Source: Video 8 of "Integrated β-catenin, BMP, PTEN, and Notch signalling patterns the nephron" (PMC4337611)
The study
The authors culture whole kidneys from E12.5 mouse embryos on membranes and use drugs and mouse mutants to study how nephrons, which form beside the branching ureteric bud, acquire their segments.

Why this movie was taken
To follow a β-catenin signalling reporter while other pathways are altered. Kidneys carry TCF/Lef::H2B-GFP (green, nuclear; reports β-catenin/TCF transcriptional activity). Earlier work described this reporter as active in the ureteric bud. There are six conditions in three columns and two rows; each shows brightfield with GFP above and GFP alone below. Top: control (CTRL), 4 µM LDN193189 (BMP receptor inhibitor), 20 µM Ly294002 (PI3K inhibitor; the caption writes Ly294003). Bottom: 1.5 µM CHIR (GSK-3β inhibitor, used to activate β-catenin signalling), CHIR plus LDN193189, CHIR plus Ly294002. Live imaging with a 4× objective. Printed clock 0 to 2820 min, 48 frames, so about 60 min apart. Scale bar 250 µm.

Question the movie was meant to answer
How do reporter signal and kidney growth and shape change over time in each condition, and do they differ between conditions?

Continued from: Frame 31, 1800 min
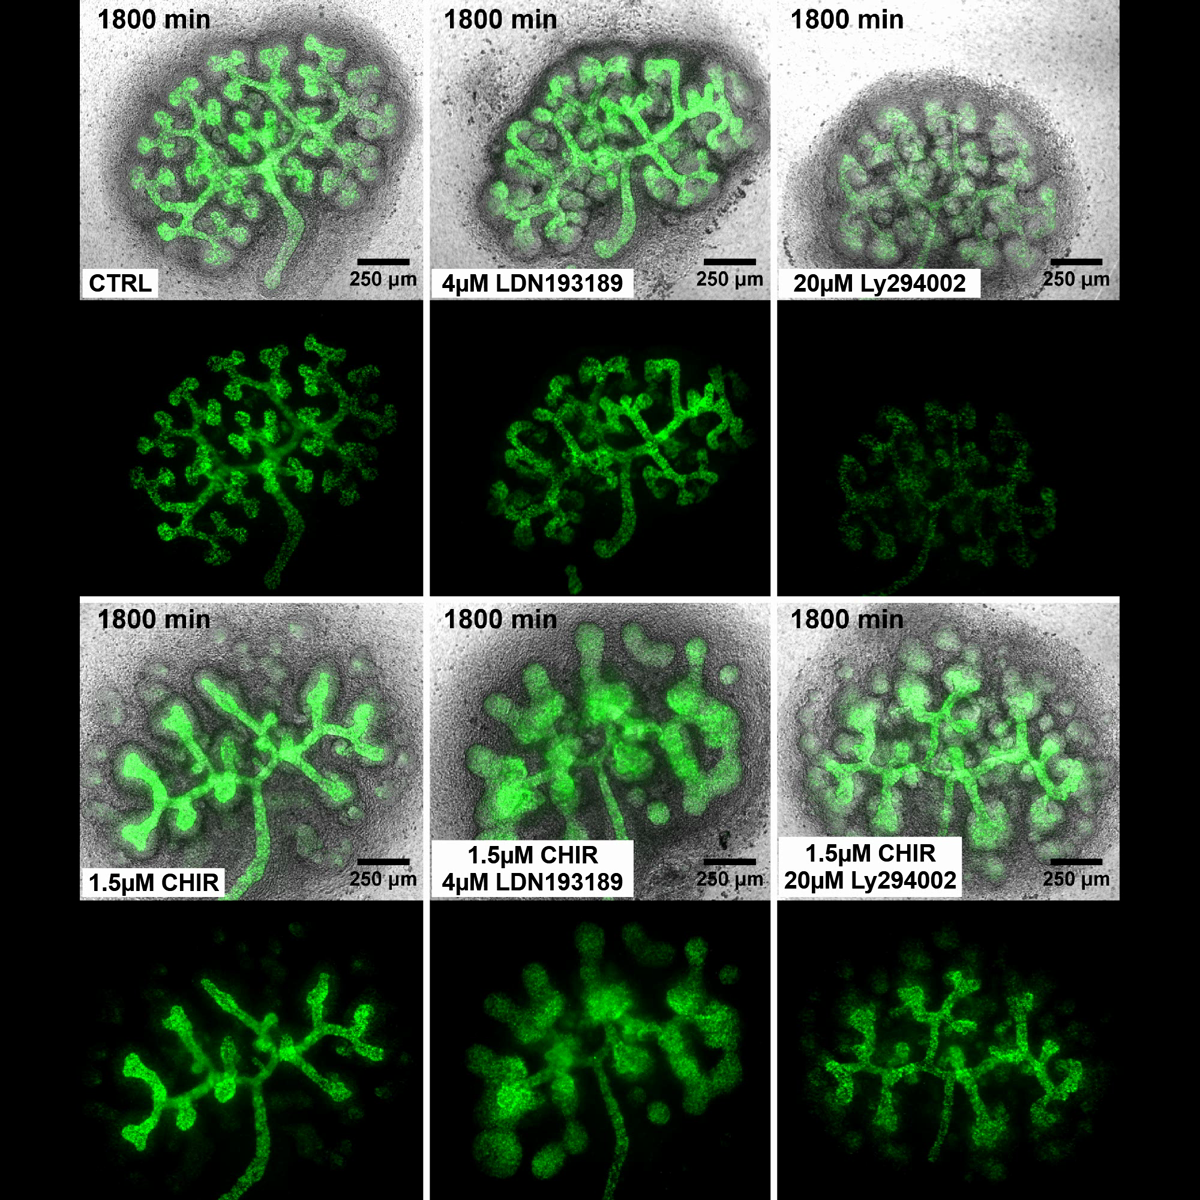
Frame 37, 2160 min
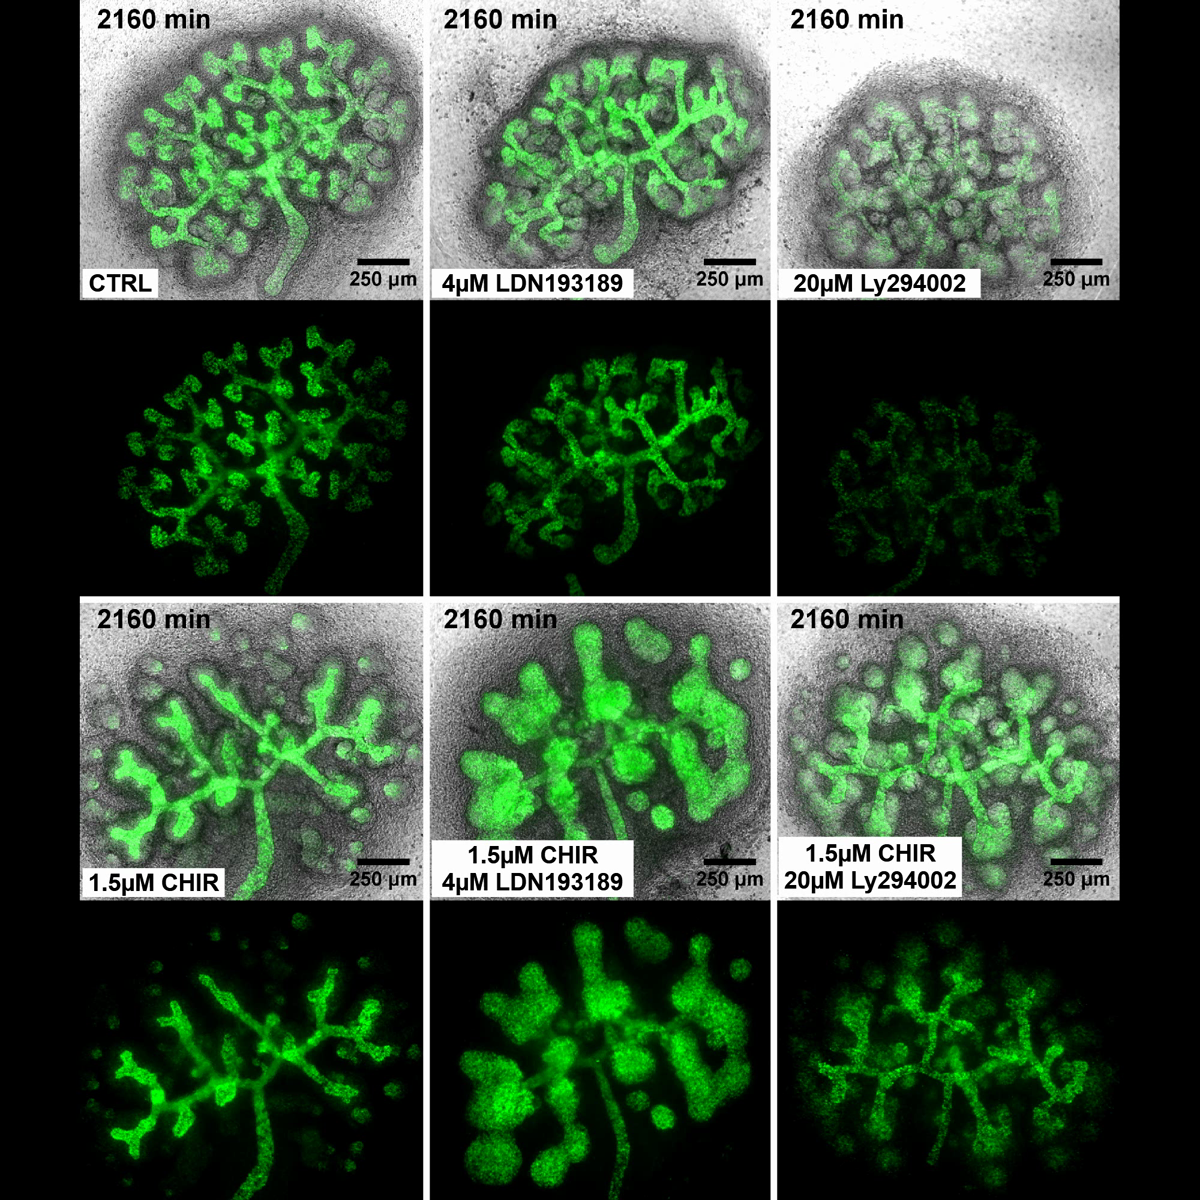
Β-catenin/TCF activity keeps climbing in the mesenchymal bodies under CHIR plus LDN193189, while their layout hardly changes. The merged masses brighten steadily until many rival the bud, and their borders smooth and sharpen. Most of the change is therefore reporter accumulating in cells already recruited, probably with further compaction, rather than new bodies forming. TCF/Lef::H2B-GFP fills them fairly evenly, with no obvious internal gradient that would suggest segments.

CHIR plus Ly294002 bodies now gain reporter too, especially around bud tips, so their weak signal at 1800 min was partly a delay. They remain separate and dimmer. With CHIR alone, small isolated bodies brighten from near background, more than doubling, while several bulbous bud tips narrow and resolve into forks. The branching block is thus partial and reversible. Loss of CHIR is an unlikely cause, because the same drug is still driving reporter up in the mesenchyme of the same kidney; adaptation within the bud, whose own reporter peaked near 720 min, is more plausible.

Control buds add small forked tips at the periphery. LDN193189 buds gain little ground. Pale, rounded bodies between LDN193189 and Ly294002 branches are clearer and carry weak reporter, well below the CHIR bodies. The Ly294002 bud itself has lost about a third of its 720 min signal, while control is unchanged.

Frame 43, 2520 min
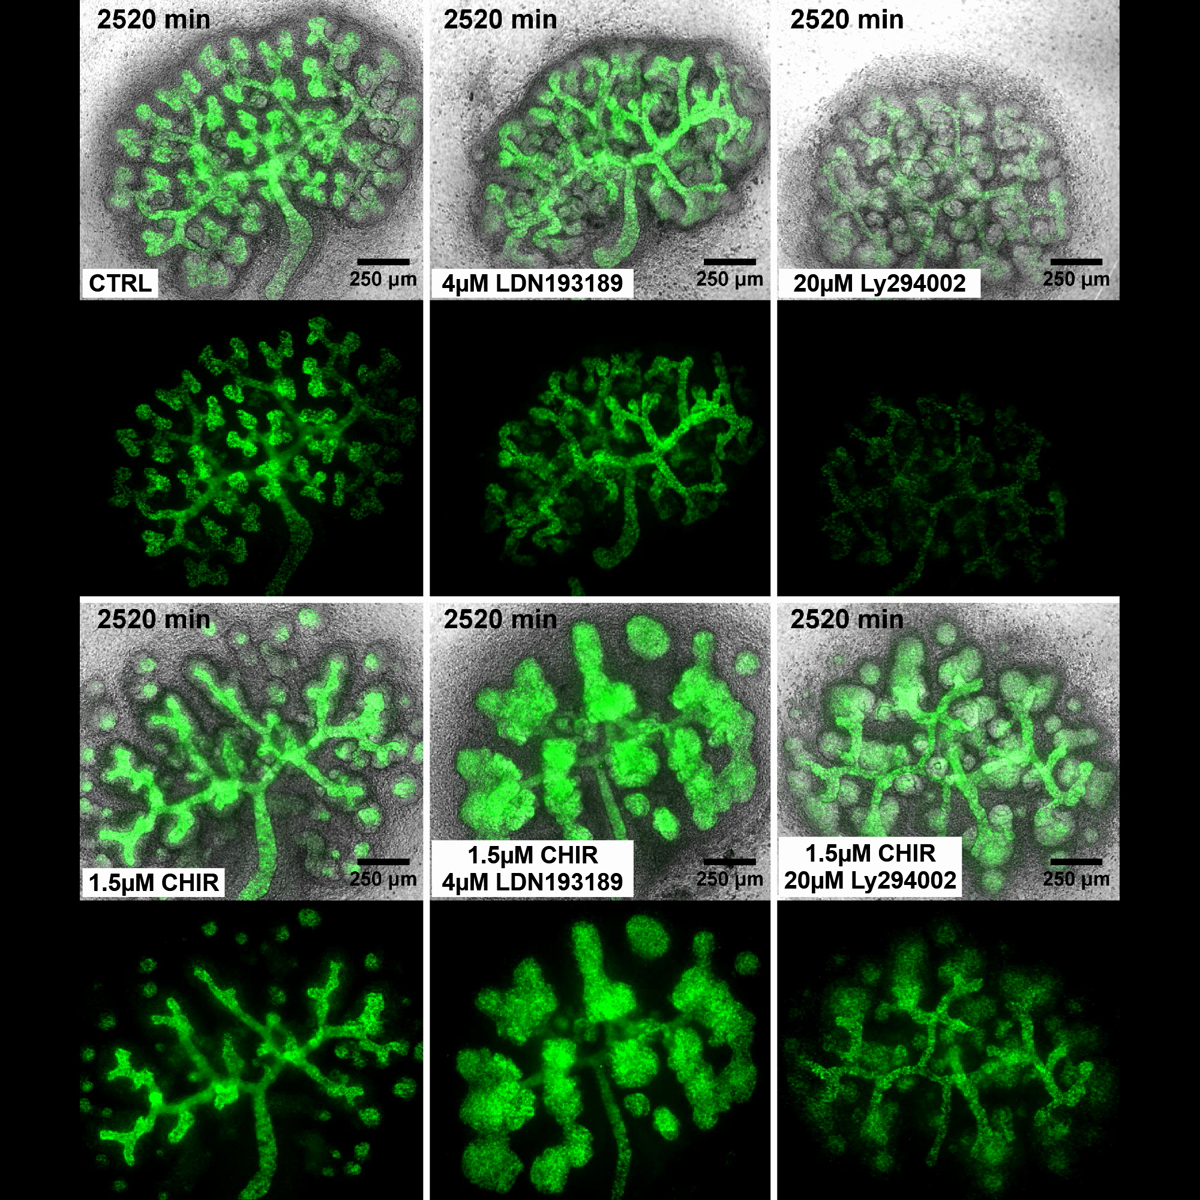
Β-catenin-activated tissue is now changing shape while its reporter approaches a ceiling. Under CHIR plus LDN193189, the formerly smooth masses gradually become knobbly and indented; the long outer mass turns beaded, and the larger clumps break into lobes. TCF/Lef::H2B-GFP has levelled off in most outer masses but still rises in inner ones and in the isolated oval body, with no consistent gradient. The lobes therefore form without any surge in β-catenin output. Cells may be compacting or partitioning into separate epithelial units, although uneven proliferation or folding could also produce lobes.

With CHIR alone, the isolated bodies roughly double their signal and become compact clusters of distinct positive nuclei. They reach the level the LDN193189 combination had about 10 hours earlier, so β-catenin activation does not require BMP inhibition; LDN193189 probably advances it and increases its extent. Bud tips continue to fork slowly. CHIR plus Ly294002 bodies grow rounder and sharper but gain reporter more slowly, by about a third, again separating organisation from reporter level.

In control, LDN193189 and Ly294002 kidneys, pale bodies between branches become better defined, some ring-like with Ly294002. They are probably maturing nephrons, with weak reporter in many; the bud remains brighter. In other cultures Ly294002 gave fewer but enlarged nephrons (PMC4400645).

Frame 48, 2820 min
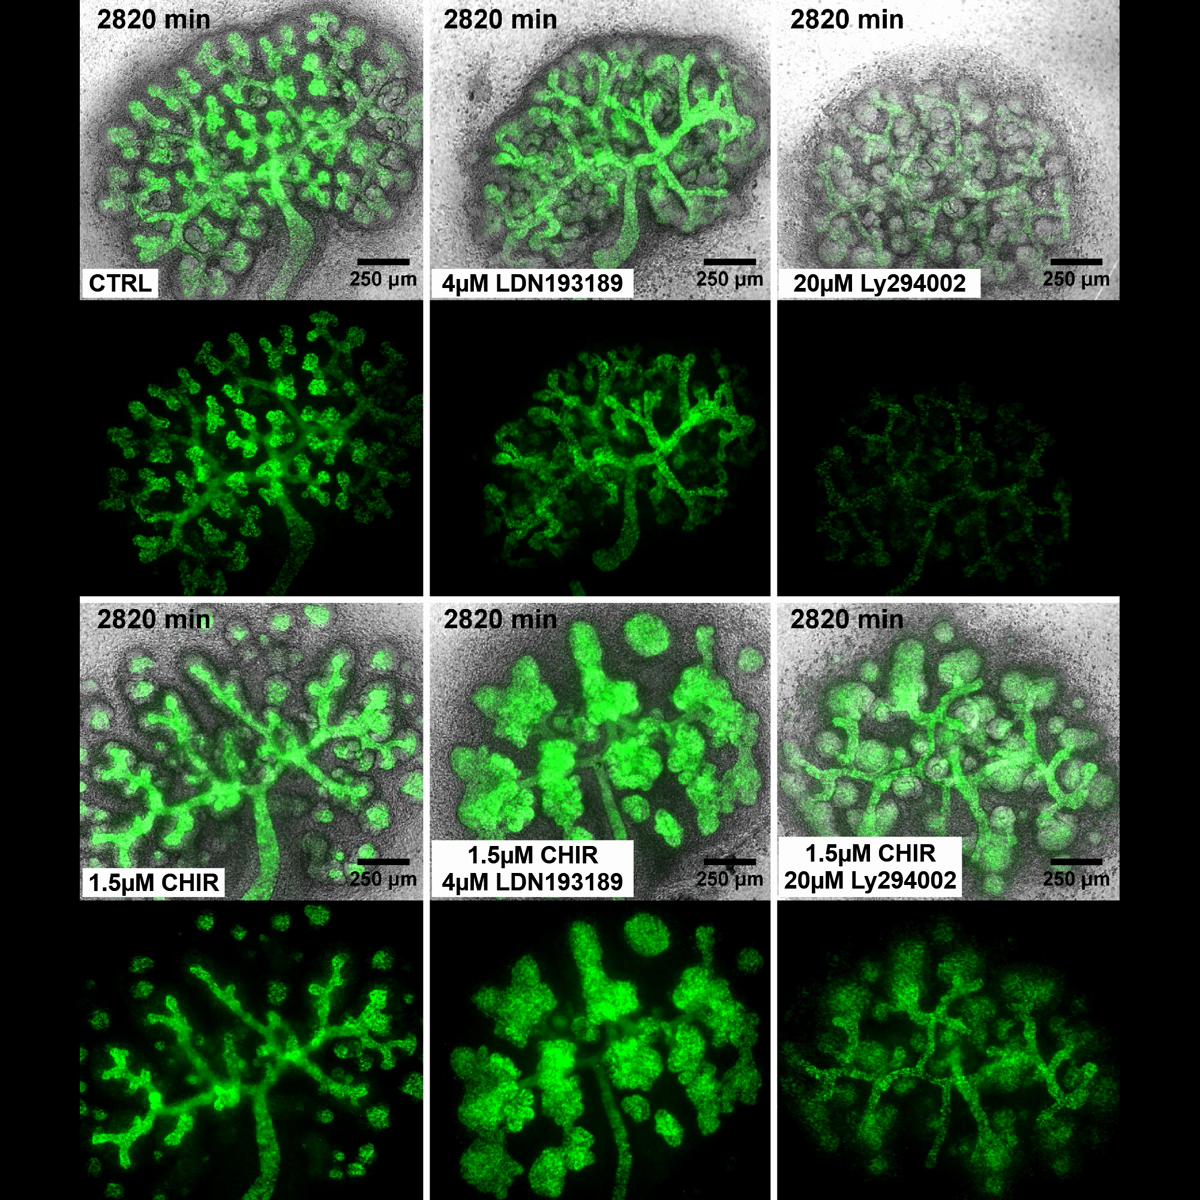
Under CHIR plus LDN193189, the β-catenin-activated tissue is now subdividing more than it is expanding. Its masses gradually resolve into small, rounded lobes, while TCF/Lef::H2B-GFP holds steady or dips slightly in the outer ones and still fills them. This favours local compaction or epithelial partitioning over further recruitment, although stable H2B-GFP could hide a falling transcription rate. In other work high β-catenin activity induces nephrons but hinders their later epithelialisation (PMC4400645), so these lobes need not be proper tubules; segment and epithelial markers would be needed to tell.

With CHIR alone, the isolated bodies stay separate but keep brightening, by about a fifth, and now approach the outer masses of the LDN193189 combination. The difference left between them is mainly timing, size and merging. Bud tips extend and fork a little further. CHIR plus Ly294002 bodies remain large, smooth and rounded with weaker reporter, so aggregation proceeds under PI3K inhibition without the lobulation seen with LDN193189.

Control tips keep forking modestly. LDN193189 and Ly294002 kidneys change little, with reporter strongest in the bud and weak in nephron-like bodies; the Ly294002 bud ends about 40% below its 720 min level. Across the movie, strong mesenchymal reporter required CHIR, and BMP receptor inhibition accompanied its earliest and most extensive response; one explant per condition leaves the size of that difference uncertain.

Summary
The ureteric bud and mesenchyme instruct each other: mesenchymal GDNF drives branching, and bud Wnt9b prompts progenitors to form nephrons. At 0 min, TCF/Lef::H2B-GFP marks essentially only the bud. The control bud forks repeatedly to 2820 min, while pale bodies with weak reporter, probably nephrons, appear between its branches. LDN193189 and Ly294002 kidneys also branch and form such bodies, but LDN193189 branching slows after about 1440 min. The Ly294002 kidney grows least, and its bud reporter, dim from the start, falls about 40% from 720 to 2820 min.

CHIR changes both tissues. By 720 min bud reporter rises modestly, and tips remain bulbous and fork less. Mesenchymal reporter first appears between 600 and 840 min in all three CHIR explants, in clusters best seen with LDN193189; by 1440 min it fills discrete bodies far from the bud. Progenitors probably aggregate as β-catenin bypasses the local bud signal. CHIR plus LDN193189 produces large, bright, merged masses whose reporter mostly levels off after about 2200 min and which become lobed by 2820 min. CHIR alone gives small, separate bodies that brighten about 10 hours later; CHIR plus Ly294002 gives large, smooth, dimmer ones.

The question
The movie answers this partly. It clearly shows that the conditions diverge: without CHIR, reporter remains strongest in a branching bud; with CHIR, branching slows and mesenchymal bodies gain reporter (600 to 2820 min). CHIR plus LDN193189 gives the earliest and most extensive signal, CHIR alone small bodies that approach similar brightness late, and CHIR plus Ly294002 large bodies with weak signal. Other cultures of E12.5 reporter kidneys agree that CHIR plus LDN193189 acts faster and more strongly than CHIR alone, with cells staying near the tips (PMC4400645). The size of the differences is uncertain: each condition has one explant, starting brightness varies, tissue depth affects GFP, some kidneys outgrow the field, and stable H2B-GFP conceals declining transcription. Segmentation cannot be judged without markers.

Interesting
1. CHIR-treated bud tips stall, then fork again after about 1800 min, although bodies in the same kidney keep gaining reporter. Bud reporter peaks near 720 min and then declines, so the bud may adapt, or GDNF supply may recover; simple loss of CHIR is unlikely. The recovery is clear; its cause is not. Measuring Axin2, Ret and Gdnf over time, with CHIR refreshed or washed out, would separate these.

2. Smooth CHIR plus LDN193189 masses become lobed between 2160 and 2820 min, once their reporter has mostly stopped rising. Cells may be partitioning into epithelial units, or growing and folding unevenly. BMP inhibition may not be needed: in the study's Six2-lineage movie, masses under CHIR alone also become lobed. I am confident of the shape change, but not its mechanism. E-cadherin, laminin and segment-marker staining, EdU and single-cell tracking would test it.

3. PI3K inhibition lowers bud reporter, although in nephron progenitors it was reported to activate β-catenin (PMC4400645). A second Ly294002 explant in this study starts at least as bright as its control and also fades, so starting variation is not the whole explanation. The two tissues may respond oppositely, or weakened Ret signalling may change bud state; late Ly294002 and LDN193189 tips are slender, and both drugs reduce Six2 progenitors elsewhere (PMC4400645). I am confident of the decline and unsure of the cause. Axin2 and phospho-AKT measured separately in bud and progenitors, with added GDNF, would help.

